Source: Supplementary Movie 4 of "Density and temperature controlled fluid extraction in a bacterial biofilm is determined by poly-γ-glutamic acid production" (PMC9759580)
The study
The authors put a 3 µl drop of B. subtilis on MSgg agar, a biofilm-promoting medium, let it dry, and image the first hours of colony growth from below, through the agar, on a temperature-controlled microscope. They compare the wild type with mutants.

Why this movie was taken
It is a particle image velocimetry (PIV) analysis of a brightfield movie, which estimates local displacement between successive images. The text cites it for wild-type NCIB 3610, in experiments at 38 °C; the file's own caption does not name the strain. Single panel at the colony edge. Red hatching is the masked area, the agar outside the colony. Small black arrows are velocity vectors. Colour is vorticity (local rotation), from -3 (dark blue) to 3 (yellow) per second; the sign gives the direction of rotation. No clock or scale bar is printed. A related figure used 10 frames per second about 4.5 h after deposition; whether this is the same recording is not stated.

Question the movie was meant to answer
Is there movement within the young colony, where is it, and does it have any local rotation?

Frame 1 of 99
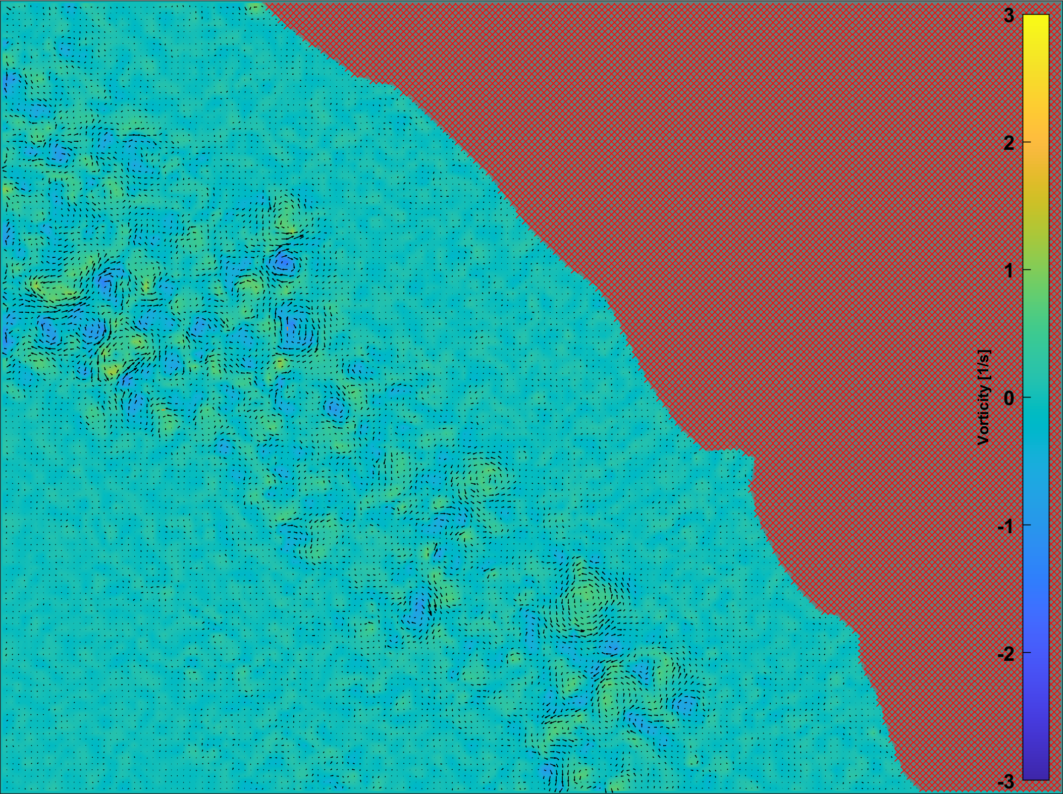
This is the margin of a young *Bacillus subtilis* colony, a crowded population of rod-shaped cells feeding on the agar beneath them. In this species, genetically identical cells can be flagellated swimmers or non-motile chains and matrix producers. Colonies expand by growth and division, but flagellated cells with enough liquid around them can also swim, and in other dense suspensions neighbouring rods align and drag fluid together, producing short-lived whirls called bacterial turbulence. The experiment asks whether such motion exists here, and where.

Already the colony is mechanically divided. Cells move collectively in a patchy band that follows the margin but sits well behind it, where vectors curl around compact vortices. Neighbouring patches rotate in opposite senses, mostly at about 1 per second and locally near 1.5, so the band has no shared direction of rotation. Growth, with doubling times of tens of minutes, strains a colony far too slowly to explain this; flagellar swimming is the likely motor, though one velocity map cannot prove it.

The outer rim and the deeper interior show almost no displacement. Rim cells are perhaps held in a thin, poorly wetted layer, and interior cells may be packed or matrix-bound, although poor image texture could also hide motion there from PIV.

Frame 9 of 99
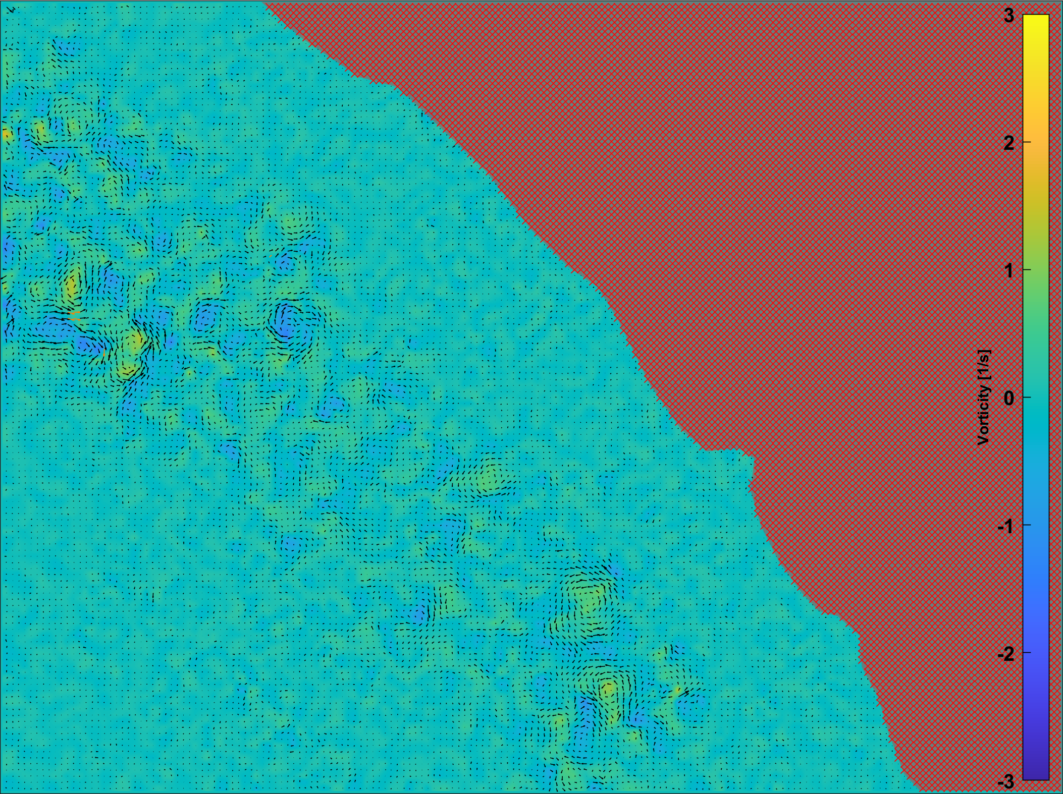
The swarming-like motion stays confined to the same band while the cells within it rearrange. Several whirls keep both position and direction of rotation: one on the band's rimward flank has become the dominant vortex there as its same-sense neighbour faded, and a broad, opposite-sense whirl farther along the margin also persists. In the busiest patch, by contrast, elongated rotating regions shift and reshape, and a stream of cells now runs between counter-rotating neighbours. That continuity from frame to frame argues for real collective flow rather than PIV noise.

Aligned swimmers probably push and drag their neighbours, so local streams bend, merge and break up. If frames are 0.1 s apart, this interval is only about 0.8 s, and a vorticity of 1–2 per second turns a patch by well under a quarter turn. Persistence this brief therefore cannot yet separate transient turbulence from whirls pinned by local liquid or cell packing. The rim and deep interior remain nearly still.

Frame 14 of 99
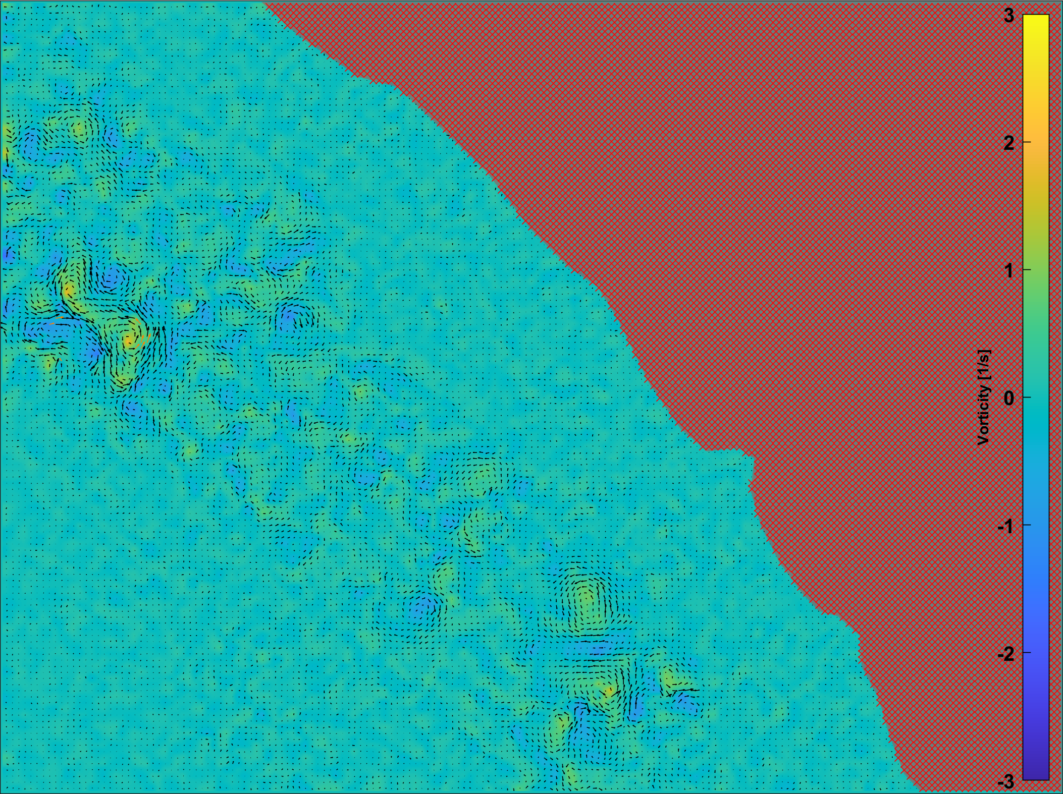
The motile cells in the busiest patch are organising into a stronger, more continuous stream. Two whirls with the same direction of rotation, separate at first, become linked by a sinuous strip of same-sense vorticity, reaching about 1.7 per second in places. Long vectors run along this strip, with opposite-sense patches beside it. Part of the vorticity here is therefore probably shear along a fast lane of cells rather than closed rotation. Aligned swimmers likely reinforce one another's motion and the fluid they drag, until the lane bends and curls into whirls at its turns.

Elsewhere the flow is losing order: the rimward vortex that dominated earlier weakens, becomes distorted and only partly recovers, while a same-sense neighbour fades. That argues against this vortex being firmly pinned. The broad whirl farther along the margin keeps its place and direction, so lifetimes differ locally, perhaps with liquid depth or the density of motile cells. The active band has not spread into the quiet rim or interior.

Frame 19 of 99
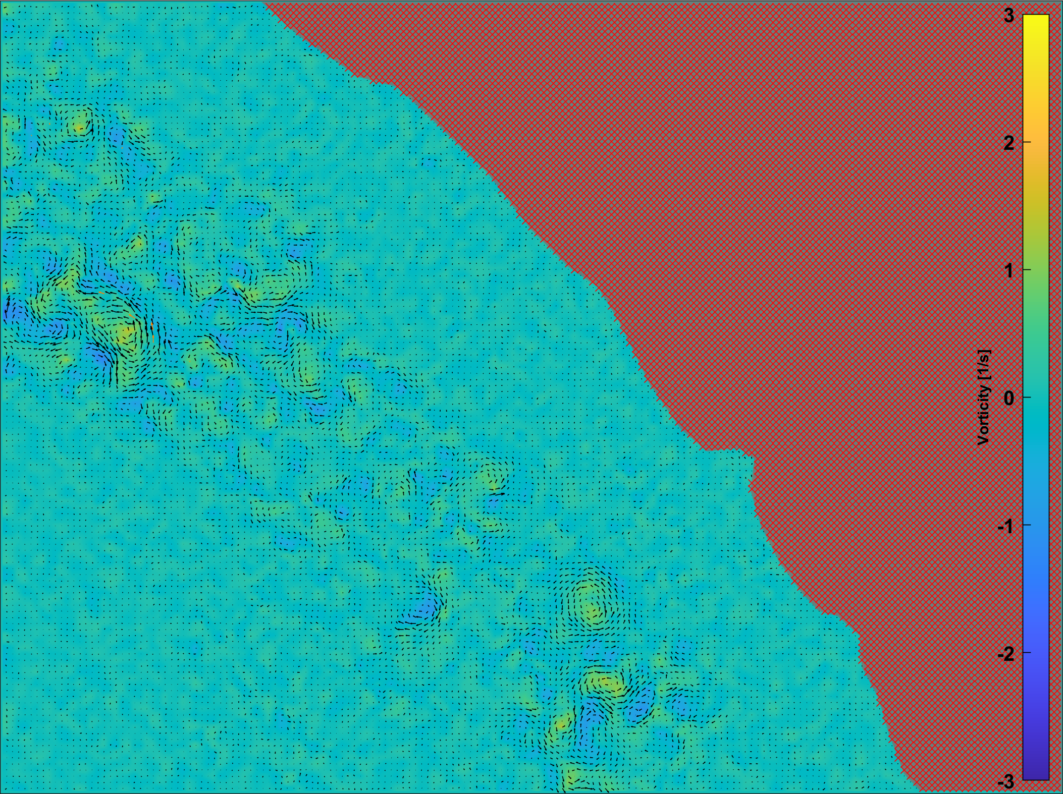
The fast lane of motile cells is curling into a whirl at one end without yet breaking apart. The strip of shared rotation stays continuous while its two strong centres even out; then one end weakens, and the other broadens into a rounder vortex at about 1.3 per second, with vectors arcing around it and opposite-sense patches along its flanks. This supports the earlier idea that lanes and whirls are interchangeable states of one flow. Neighbouring swimmers probably align into a jet, which then bends because collectively swimming rods do not hold a straight course for long.

Toward the rim, the opposite-sense vortex recovers briefly beside a strengthening counter-rotating partner, then fragments, while the partner stretches into a curved band. If frames are 0.1 s apart, these patches reorganise before completing even a quarter turn, as expected for turbulence-like flow. The broad whirl farther along the margin still persists, so stability remains local, and the rim and deep interior stay quiet.

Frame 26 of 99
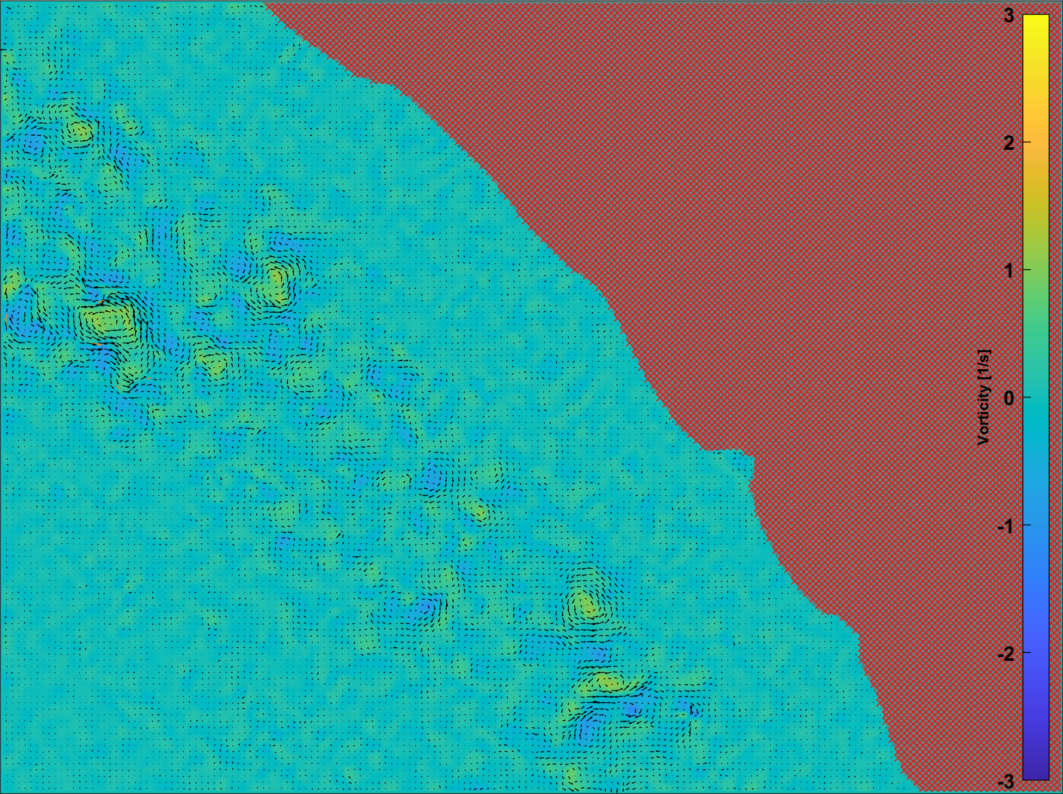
The swimming cells are rolling their flow up into compact whirls. Toward the rim, the curved band left by the earlier vortex's partner contracts within a few frames into a round vortex of about 1–1.5 per second, which then holds its place, with vectors circling it and weaker opposite-sense patches at its flanks. This is the clearest case so far of a bent stream closing on itself, probably because cells keep aligning with curving neighbours and the fluid they drag.

The larger whirl in the busiest patch gathers more slowly: it stays drawn out as a sinuous strip with a trailing tail for most of the interval, and becomes more compact only at its end, the tail still attached.

The broad whirl farther along the margin and the counter-rotating patches beside it keep their places while fluctuating in strength. At 0.1 s per frame, that whirl would have lasted about 2.5 s, only about a sixth of a turn, so local pinning remains unproven. The rim and deep interior remain quiet.

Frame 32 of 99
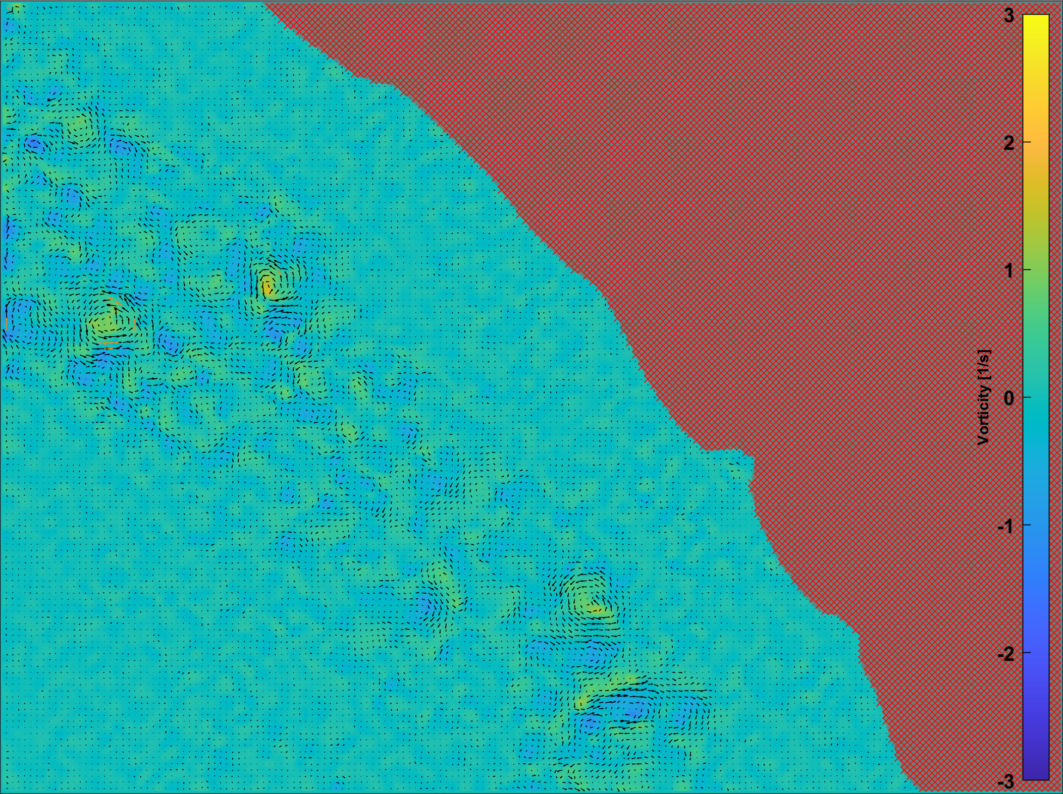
Two same-sense whirls in the busiest part of the band now behave differently, although the swimmers in both are presumably similar. The rimward one stays anchored and round while its strength fluctuates, ending with a smaller core near 1.6 per second. The larger one, which the last note called compact, is pulled out again within a few frames. Its rotation concentrates at one end, its trailing tail separates and fades, and it ends rounder but weaker, near 1 per second, with opposite-sense patches where the tail had been. Streams of neighbouring cells probably shear it and then let it round up. Its brief peaks deserve caution, because some vectors there look interpolated.

Farther along the margin, the broad whirl persists, now about 3 s at 0.1 s per frame, or just over a fifth of a turn. Beside it, cells form a lane of long parallel vectors between opposite-sense strips, so the vorticity there is mainly shear. The rim and deep interior remain quiet.

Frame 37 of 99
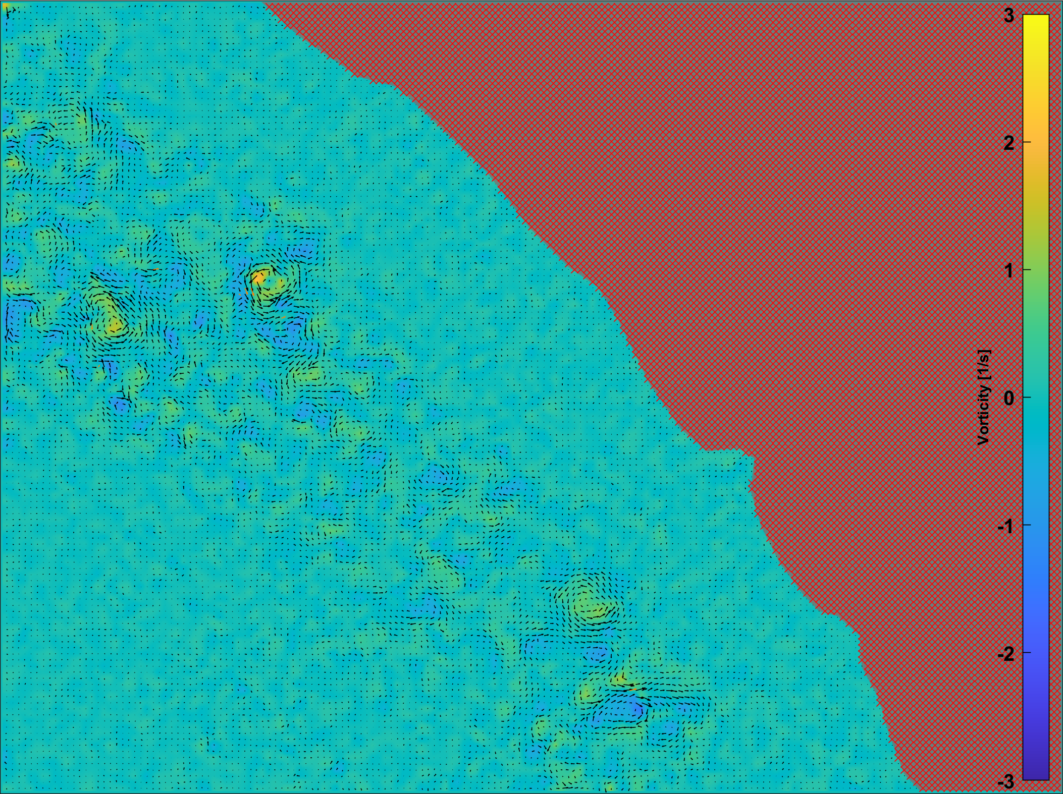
The swimmers are sustaining whirls in some places while losing them in others, so motility continues but its coordination is local. The larger whirl in the busiest patch regains rotation almost at once, becoming rounder near 1.5 per second before stretching again; the weakening noted earlier was therefore a fluctuation, not the start of decay. The rimward whirl stays anchored with its core near 2 per second, although that core flickers in shape. Farther back along the band, a weaker whirl rounds up briefly, then breaks into small mixed-sense patches, probably because streams there stop reinforcing one another.

At the other end of the band, one shear strip beside the fast lane breaks into pieces while its opposite-sense partner becomes more compact. Its neighbour, the broad whirl, persists at about 3.6 s if frames are 0.1 s apart, just over a quarter turn. That modestly strengthens the case for local stabilisation, perhaps by liquid depth or cell packing. The quiet zones remain quiet.

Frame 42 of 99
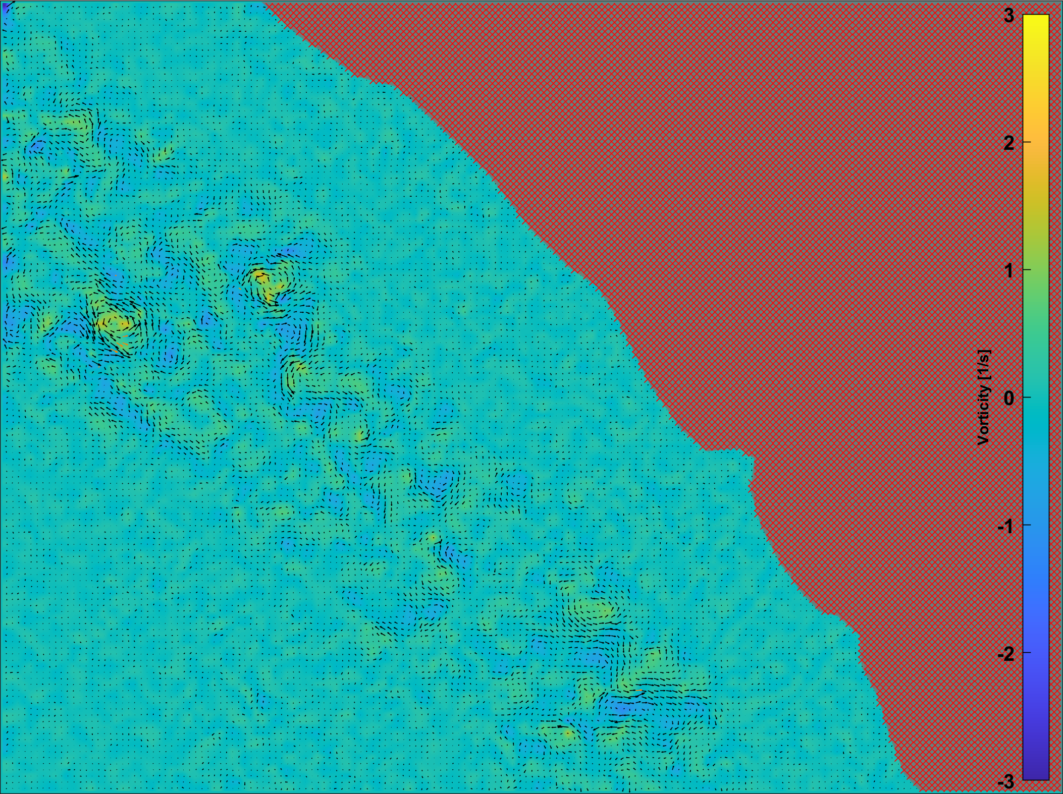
The swimmers keep their motion but shift where it is coordinated. The broad whirl farther along the margin, the longest-lived so far, loses coherence: its rotation fades over a few frames to a small, flattened remnant near 1 per second, with a stream of parallel vectors along its interior side. At 0.1 s per frame it held together for about 4 s, roughly a third of a turn, so this weakens the case for local stabilisation, though earlier whirls have recovered from similar dips. The neighbouring fast lane probably shears it, since long vectors there still run between opposite-sense strips.

In the busiest patch, the larger whirl goes the other way, contracting from a stretched form into a rounder core near 1.5–2 per second. The rimward whirl stays anchored while its core changes shape. Beyond an opposite-sense patch beside it, a small same-sense curl strengthens, perhaps because cells streaming between them are turning. Activity remains within the band.

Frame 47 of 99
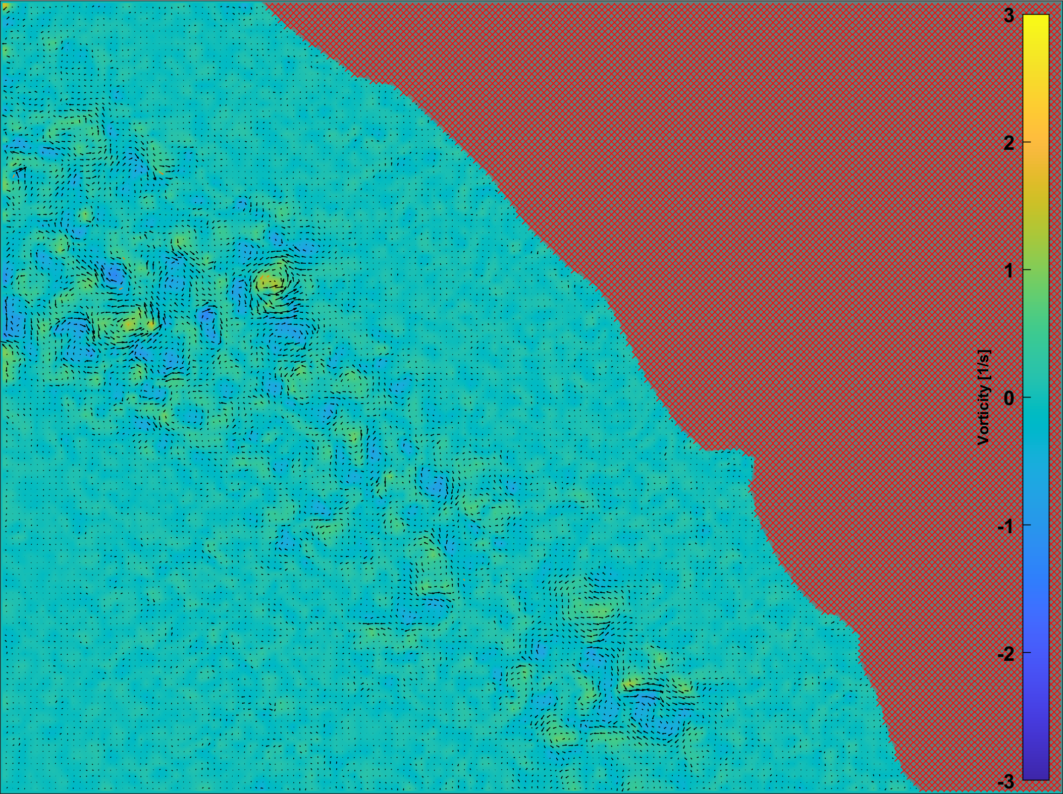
The swimmers around the busiest patch are settling into neighbouring whirls of alternating rotation. An opposite-sense patch on the rimward flank of the larger whirl strengthens early and lasts, and by the end several others near 1 per second surround it. *B. subtilis* swimming among micropillars also forms vortices that alternate in sense and are bound through the fluid (PMC6203773); a weaker version probably applies here, as cells on a shared border can then move the same way. The larger whirl itself first tightens, its core briefly reaching about 2 per second, among the strongest rotation so far, then relaxes and flattens at the end, perhaps squeezed by these neighbours.

The rimward whirl remains anchored with a flickering core. If frames are 0.1 s apart, it has now held for about 2.5 s, between a quarter and a third of a turn. The small curl beside it relaxes, so its strengthening was brief.

Farther along the margin, the broad whirl partly recovers near 1 per second in its old place, though smaller, so its earlier fading was a dip rather than a loss. This restores some support for local stabilisation, even as the adjacent shear strips keep breaking and reforming. The rim and deep interior stay quiet.

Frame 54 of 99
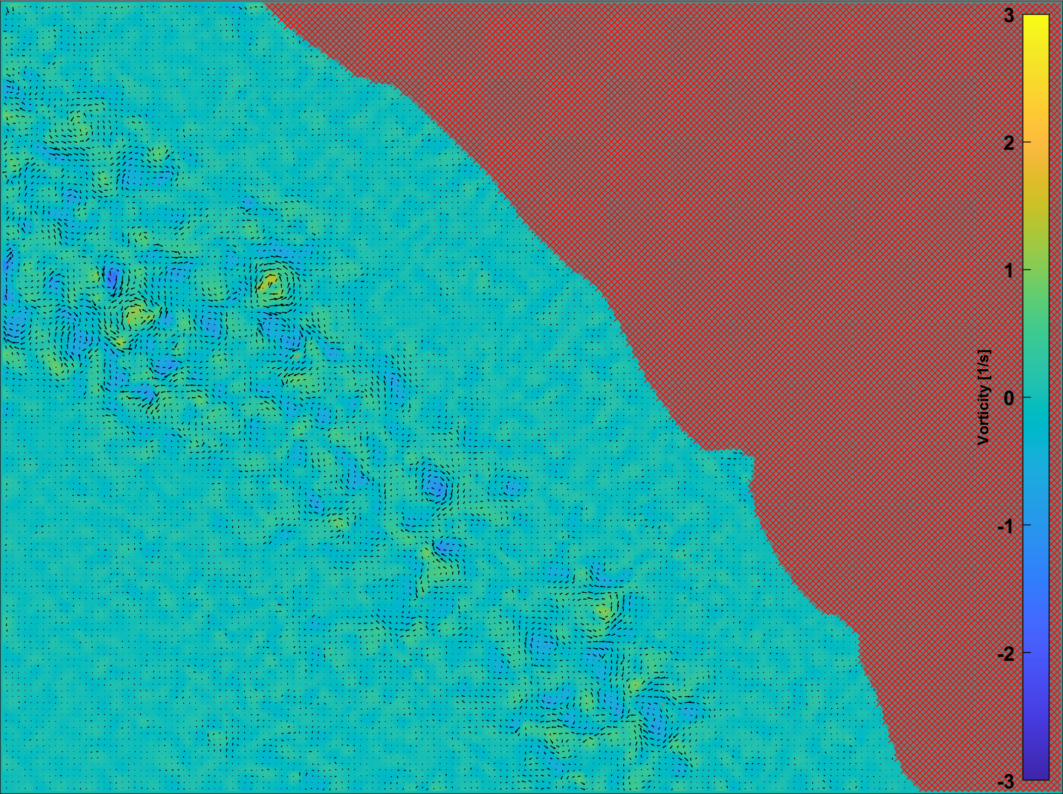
The swimmers keep the alternating-vortex pattern around the busiest patch, but its members are not equally stable. The rimward whirl stays anchored while its core fluctuates between about 1.1 and 1.6 per second; if frames are 0.1 s apart, it has lasted just over 3 s, or about a third of a turn. Beside it, an opposite-sense patch rounds up into a whirl with vectors circling it, then stretches and splits within a few frames. A counter-rotating neighbour can therefore come and go without taking the main whirl with it.

The larger whirl rounds up again almost immediately, tilts into an oblong and ends more compact with a short tail. Its earlier flattening was thus probably flicker, which weakens the suggestion that neighbours squeezed it.

Midway along the band, an opposite-sense whirl persists and becomes more compact. Farther along, the fast lane breaks into weaker mixed-sense patches, probably as cells lose alignment, while the broad whirl survives with a smaller core. The rim and deep interior remain quiet.

